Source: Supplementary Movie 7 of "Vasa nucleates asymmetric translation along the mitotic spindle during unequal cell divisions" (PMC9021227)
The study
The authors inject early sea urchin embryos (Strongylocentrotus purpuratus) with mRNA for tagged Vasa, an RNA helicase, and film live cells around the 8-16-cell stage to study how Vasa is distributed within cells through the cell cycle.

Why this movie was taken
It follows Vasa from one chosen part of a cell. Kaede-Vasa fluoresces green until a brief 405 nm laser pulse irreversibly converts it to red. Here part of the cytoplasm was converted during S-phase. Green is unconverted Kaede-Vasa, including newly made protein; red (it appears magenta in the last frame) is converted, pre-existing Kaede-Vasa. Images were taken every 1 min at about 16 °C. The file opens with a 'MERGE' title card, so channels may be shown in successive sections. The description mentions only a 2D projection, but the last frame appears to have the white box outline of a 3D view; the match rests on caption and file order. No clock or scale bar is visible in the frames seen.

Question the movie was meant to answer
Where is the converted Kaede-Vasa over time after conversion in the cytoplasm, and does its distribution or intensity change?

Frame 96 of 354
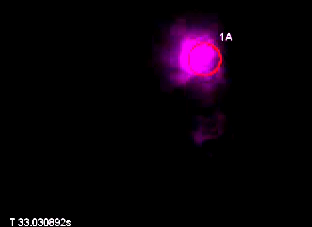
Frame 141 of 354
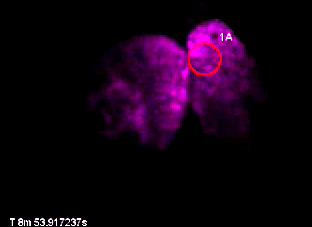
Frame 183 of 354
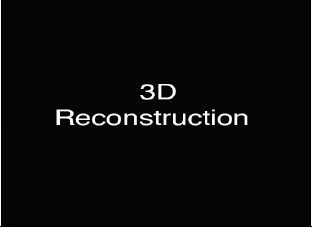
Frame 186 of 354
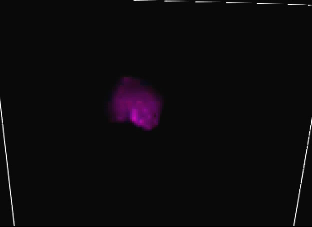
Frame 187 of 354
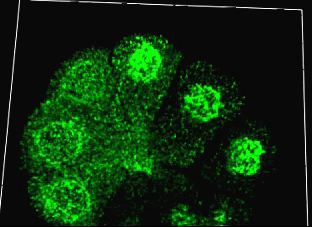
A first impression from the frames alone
Old Vasa may load onto the mitotic apparatus only before or during mitotic entry, not once mitosis is under way. Seen: the pulse lands beside a pool that is already dense and soon divides. That pool stays almost wholly unconverted as it splits, apart from a weak early patch, although abundant converted Vasa lies next to it. The left blastomere, still ringed by Vasa at the pulse, later forms a pool containing clear converted signal. Inference: spindle Vasa may be loaded in a limited window and then exchange little with cytoplasm, so the cell's phase at conversion decides the cohort's fate. The scene also complicates the stated S-phase conversion, because one adjacent cell is evidently mitotic. The main alternative is a membrane between the converted cytoplasm and the dividing pool.

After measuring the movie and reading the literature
Old Vasa joins spindles mainly at mitotic entry
In one sea urchin embryo, Vasa marked near an already formed spindle did not build up on it, while one neighbouring cell that entered division minutes later did gather marked Vasa, which is what the paper itself concludes from this experiment.

What cannot be settled comes first. The file has no membrane marker or raw stacks, and the red channel is saturated at the top and clipped at the bottom. Whether pulse site and dividing pool share a cell, and how fast spindle Vasa exchanges, stay untested.

Vasa gathers on the mitotic spindle of early sea urchin cells. A pulse turns some cytoplasmic Vasa red. The first reader saw that a spindle already formed beside the pulse stays green while it divides, whereas the left neighbour later builds a pool containing red, and inferred a limited loading window.

The contrast is there, in one embryo with one cell of each kind. Red on the dividing pool is 5-7 grey levels for two minutes and about zero by 3 min, although its green is strong and the converted domain averages over 140. In the left cell, pool red is 0-4 until 6.5 min, then reaches 70 at 10.4 min, three to four times distance-matched cytoplasm from about 10 to 13 min. So it concentrates, and does not merely spread.

Two results speak against a strict window. The formed pool is redder than its matched surroundings for its first 2.2 min, and both measured spindles in Movie 6 show the same excess at once after an M-phase pulse. In all three the excess fades rather than builds. Stray conversion is a likely source, as Methods say the laser cone passes through every plane, but early entry is possible. Loss of the patch also fails to support 'exchanges little'.

A membrane remains a rival. The 3D view shows the pool at the outer end of a wedge reaching the pulse site and no dark gap separates them, but tight membranes vanish in projections, and the left daughter stays nearly red-free. Timing also confounds: the formed pool divides by about 3 min, while red took about 7 min to reach the left pool.

The paper already reports the conclusion. Fig. S3 is titled 'Vasa does not translocate during the M-phase yet does so at the beginning of M-phase entry'; panel f is this embryo and panel h plots it. Fig. 3d-g and Fig. S4 give the M-phase tests, the next-cycle return and the model. What is left is a technical note: the 'S-phase' pulse straddles two cells, with somewhat over half the early red outside the analysed cell by a rough split. The finding is real, but it is the authors' own, and its cause is not tested by this movie.

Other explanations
1. Membrane between converted cytoplasm and dividing pool (about 30%, not excluded). For: left daughter stays nearly red-free for 10 min and a dark gap opens above it. Against: no dark gap between pulse site and pool before the pulse (smoothed green 18 or more; a real gap nearby reads 0-2), the 3D view shows a wedge running from the pool to the pulse area, and the right lobe meets the right daughter without a gap. A tight membrane would be invisible.
2. Too little time (about 35% as a contributor). The formed pool divides by about 3 min; red needed about 7 min to reach the left pool.
3. Early red on formed spindles is stray conversion (about 65% for that patch). For: present in the first image after the pulse, tends to be higher where green is denser in Movie 6, then fades; Methods say the laser cone penetrates all planes. Against: the trend with green is weak and uneven nearest the pulse (55-75 px), the patch lies on the pool side facing the pulse, and real early entry is not excluded.
4. Clipping and saturation hide weak entry but cannot make the left pool's rise.

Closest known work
PMC9021227 (opened): same movie, same protein, same conclusion. Left over as new: only the use of the dividing neighbour as an internal comparison, and the remark that the pulse straddles two cells.
PMC12925329 (opened, passages): Vasa and TDRD7 colocalise on the spindle; the passages returned have no photoconversion timing.
PMC8942963 (not opened; abstract opening seen): CENP-C is mobile in interphase and immobile in mitosis, a general parallel only.

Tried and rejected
Late red in the right daughter as post-mitotic release: too erratic (0.4-13.5). Movie 6 as clean proof of exclusion: rejected, since its spindles exceed matched cytoplasm straight after the pulse (5.7 v 0.2; 11.7 v 1.3). The ring comparison for the left pool was replaced by distance matching, because the ring includes space outside the cell. Fading of the early patch as exchange: not claimed, red is clipped. My earlier wording that the pulse falls 'largely' outside the S-phase cell was narrowed to 'straddles' after measuring the split.

